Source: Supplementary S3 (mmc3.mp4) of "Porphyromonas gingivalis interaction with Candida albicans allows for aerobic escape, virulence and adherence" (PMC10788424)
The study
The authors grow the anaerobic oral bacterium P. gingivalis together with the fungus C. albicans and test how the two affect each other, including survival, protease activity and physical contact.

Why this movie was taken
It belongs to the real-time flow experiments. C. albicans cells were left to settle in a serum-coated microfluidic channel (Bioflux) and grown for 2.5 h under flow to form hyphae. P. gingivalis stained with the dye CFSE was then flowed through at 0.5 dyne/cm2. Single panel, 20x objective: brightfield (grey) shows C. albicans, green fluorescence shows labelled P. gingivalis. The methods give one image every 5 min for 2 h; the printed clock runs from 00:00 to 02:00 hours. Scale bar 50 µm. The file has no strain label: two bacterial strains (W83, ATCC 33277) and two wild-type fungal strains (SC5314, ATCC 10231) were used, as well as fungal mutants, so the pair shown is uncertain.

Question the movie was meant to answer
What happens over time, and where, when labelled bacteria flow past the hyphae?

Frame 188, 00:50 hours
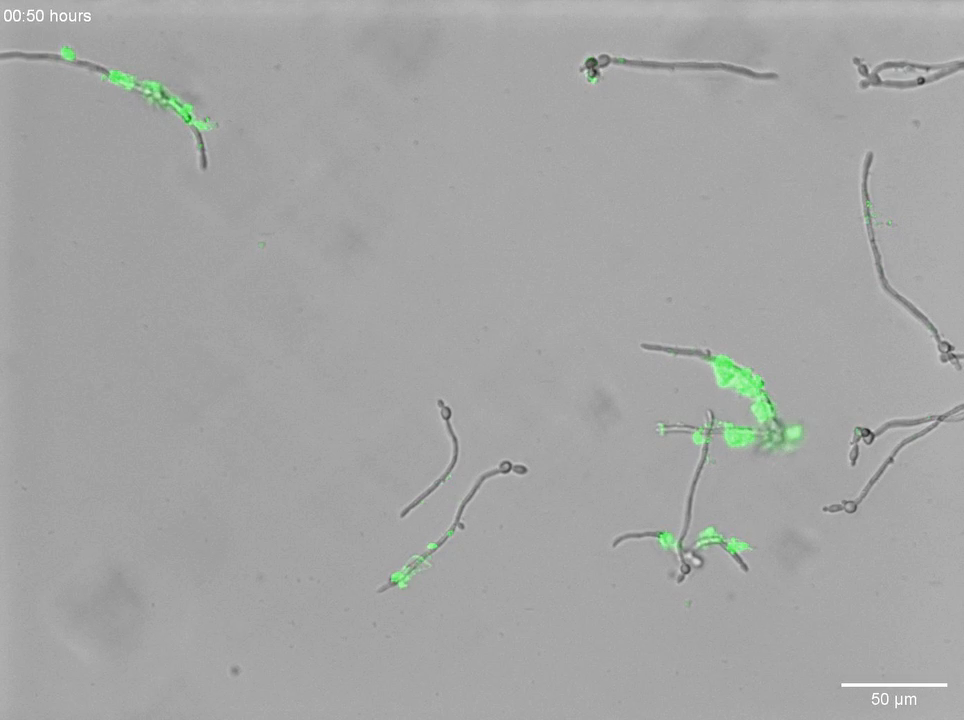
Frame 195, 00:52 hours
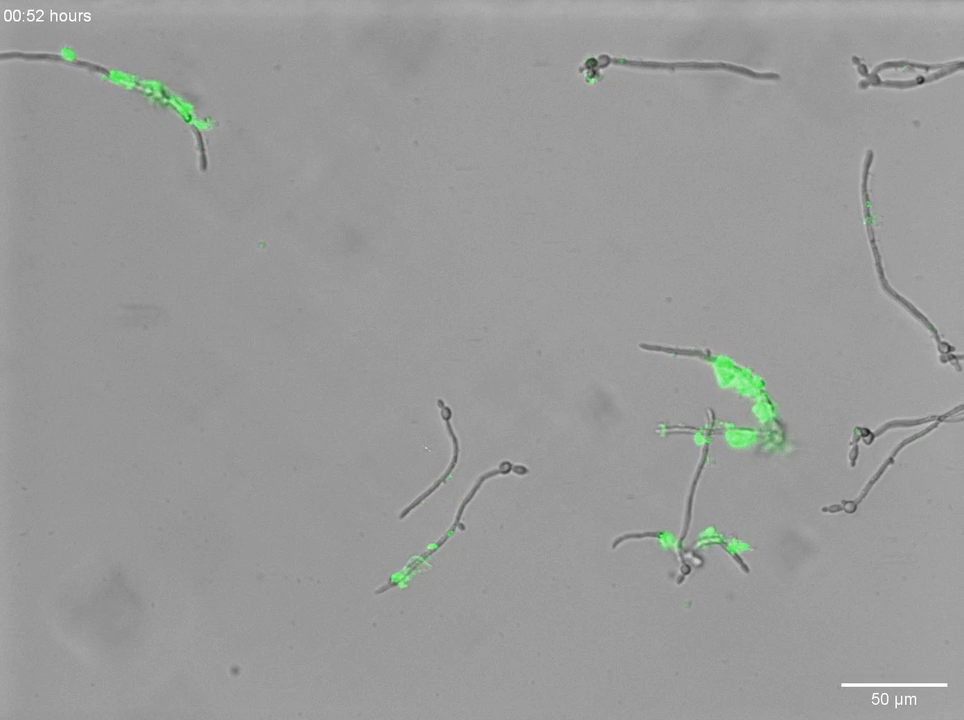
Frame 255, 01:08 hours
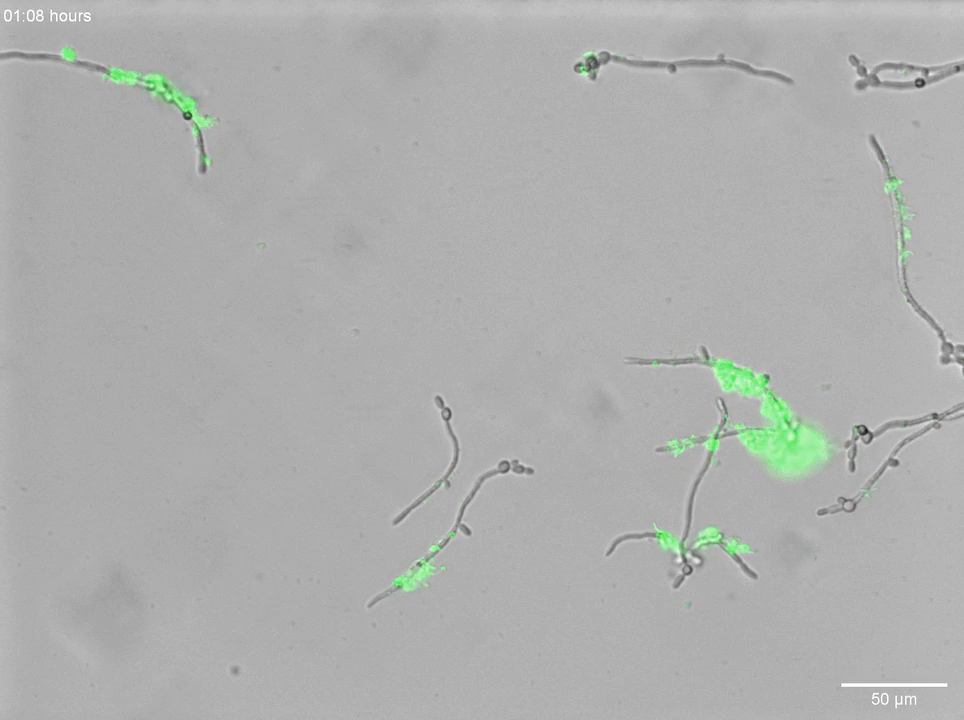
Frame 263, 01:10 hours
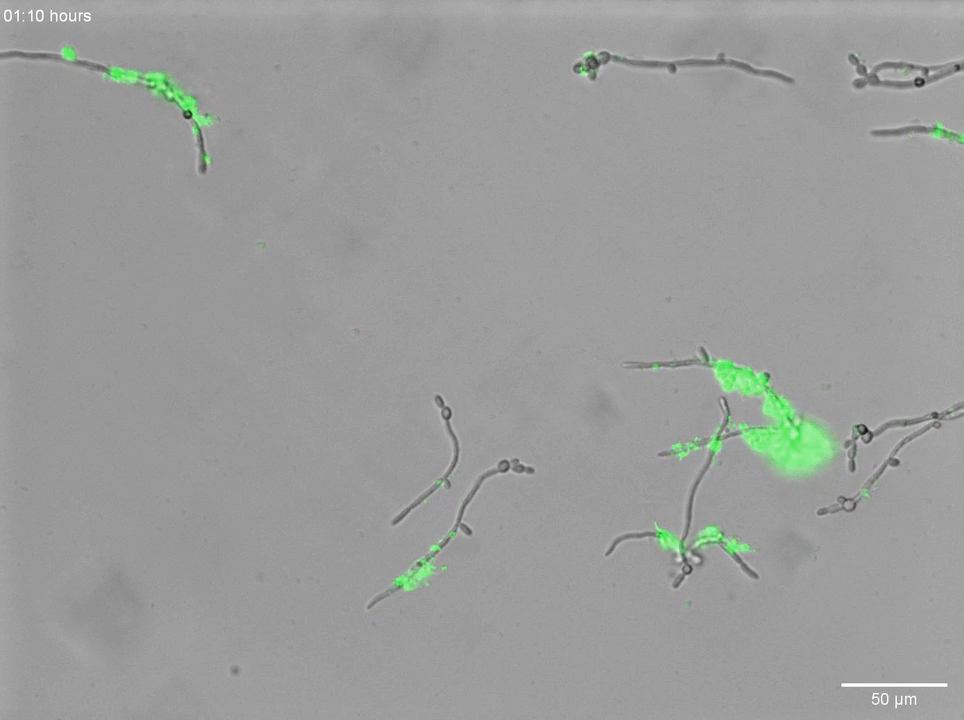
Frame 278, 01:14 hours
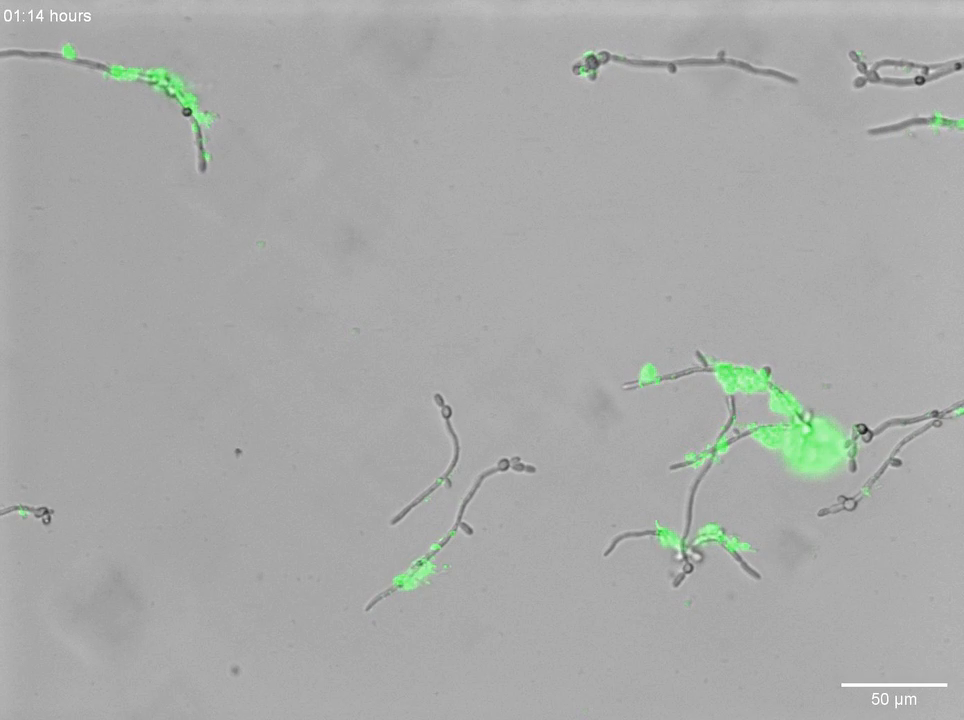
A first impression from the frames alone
After the flip, the fastest bacterial growth is at the raised, trailing end of the cell, like a streamer with a fungal skeleton. Seen: after 00:46 the displaced mother cell is blurred, and from 00:56 it gathers a mass about 40 µm across by 01:08, while the established sleeve just upstream neither shrinks nor grows comparably. Fine CFSE streamers later trail from the third cell. Inference: a base lifted into faster flow may intercept more aggregates, and bacteria-bacteria adhesion extends the mass far beyond the wall. Flipping would then increase capture, which increases drag. Slow creep of bacteria along the hypha is less likely because the sleeve did not empty.

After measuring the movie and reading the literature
A tilting fungus switches where bacteria collect
In one fungal cell in flowing fluid, bacteria piled up several times faster on whichever part was out of focus, probably lifted off the floor, and the fast-gathering spot moved when the cell tilted the other way.

The general version of this idea, that lifted hyphae catch more bacteria, did not hold up when tested in the second movie. What remains is a striking event in one cell.

The pile-up on the displaced mother cell is real. For 44 minutes the mother cell lay in focus and caught no measurable bacteria while its hyphae built a sleeve. Between 0:44 and 0:46 the cell swung over and its base lost focus while neighbours stayed sharp, so the cell tilted rather than the microscope drifting. Green then covered the base at 28 µm2 per minute, against 3 on the sleeve and 4 on a flat cell. The sleeve did not empty.

Blur could have faked this, but when the base came back into focus at 1:28 its area fell only 18%. At that moment both hyphal arms lost focus, and the rates changed places: base 1, arms 46 and 35 µm2 per minute. That is 3 of 3 sites in 1 cell. If flow runs left to right, as the rightward flip and trailing strands suggest, the arms pointed upstream, so a trailing position is not the cause. "Raised" fits; "trailing" does not.

Several results limit this. Base growth levelled from about 1:20, before full refocus, so filling up may contribute. The arms' first jump is partly relocated bacteria, and one later step looks like a single arriving clump. The bottom cell's reorientation changed nothing (3.7 to 3.6 µm2 per minute), and the upper-left cell's rise coincides with first arrival of bacteria. In the main movie, pale stretches of hypha seem favoured from the start, yet small-tile statistics give a hump, not a trend. In mmc2 the sharpest tiles gained most, and some very blurred hyphae stayed nearly bare, although the largest single mass is on a blurred hypha.

The likeliest cause for this cell is physical: fluid moves faster away from a wall, so a lifted surface meets more clumps on more sides, and clumps stick to clumps. Height, local flow and arrivals were not measured, and the proposed loop from capture to drag to further flips is untested.

The paper reports clustering and plots strain effects, and warns that out-of-focus hyphae are hard to trace. The nearest work opened shows flocs catching on fixed pillars. Searches found no report of a fungal cell exchanging capture sites by tilting.

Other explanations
Defocus inflates area: about 18% at the base on refocusing, and base growth ran at nearly constant sharpness. About 0.05 for the base; higher for the arms, which never refocused.
Redistribution of sleeve bacteria: the sleeve rose while the base gained about 900 µm2, and first-cell-region green rose 760 to 2058 µm2 over 48-80 min. About 0.05. Relocation does explain much of the arm jump at 1:28.
Chance seeding by aggregates followed by bacteria-on-bacteria growth, then filling up: about 0.25. Steps are visible at 0:50, 1:26 and 1:42; base growth levelled before full refocus; mmc2 shows strong growth on sharp hyphae and little on some blurred ones. It does not by itself explain why base and arms exchanged rates around one event.
Trailing (downstream) end or wake trapping: fits the first phase and fails after 1:28, if flow is left to right (inferred from the rightward flip and from strands trailing right). About 0.05.
Uneven adhesin or hyphal age: does not predict switching of the same surfaces within minutes. About 0.05.
Bacterial division: too slow for a roughly ninefold rise in about half an hour (established knowledge).

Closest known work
Nearest opened: PMC4538384 (passages): preformed bacterial flocs carried by flow stick to micropillars, shear into streamers and clog the device within an hour. Same: aggregates captured on obstacles in flow. Differs: fixed pillars, one bacterium, streamers at all heights. Left as new: a living fungal cell whose tilting exchanges fast and slow capture sites, in one cell.
PMC10788424 (source; opened): same system; Als3/Als1 adhesion and clustering; no height or reorientation.
PMC5715965 (opened, passages): C. albicans biofilm under flow with continual detachment and reseeding; no bacteria.
PMC11735801 (abstract only): B. subtilis leaning pillars with streamers, over days.
PMC6776110 (abstract only): base biofilm versus streamers protruding into pore space.
PMC5915736 (abstract only): P. gingivalis InlJ and C. albicans Als3.
PMC3538519 (abstract only): S. aureus adhesion forces along hyphae.
From memory, not opened: Drescher 2013, streamers catching passing cells; a title search did not return it.

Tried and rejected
General rule that blurred hypha gains more: 24-px tiles over time in both movies. Main movie humped, with mid-blur highest and rank correlation near zero; mmc2 goes the other way. The blurriest bin mixes in halo, background and very high hyphae whose dim green may fall below threshold, so it is not a clean negative, but it removes the claim of a repeat made in my first draft. Flips in general raise capture: not supported by the bottom cell, ambiguous for the upper-left. Earlier segment test: mean brightfield intensity showed no relation (rho -0.02), gradient did in the main movie (-0.66), mmc2 not significant (-0.41, p=0.08); several measures were tried. Sub-2-min tracking of arrivals: impossible, 61 distinct images. Green intensity as mass: not used, clipped overlay.

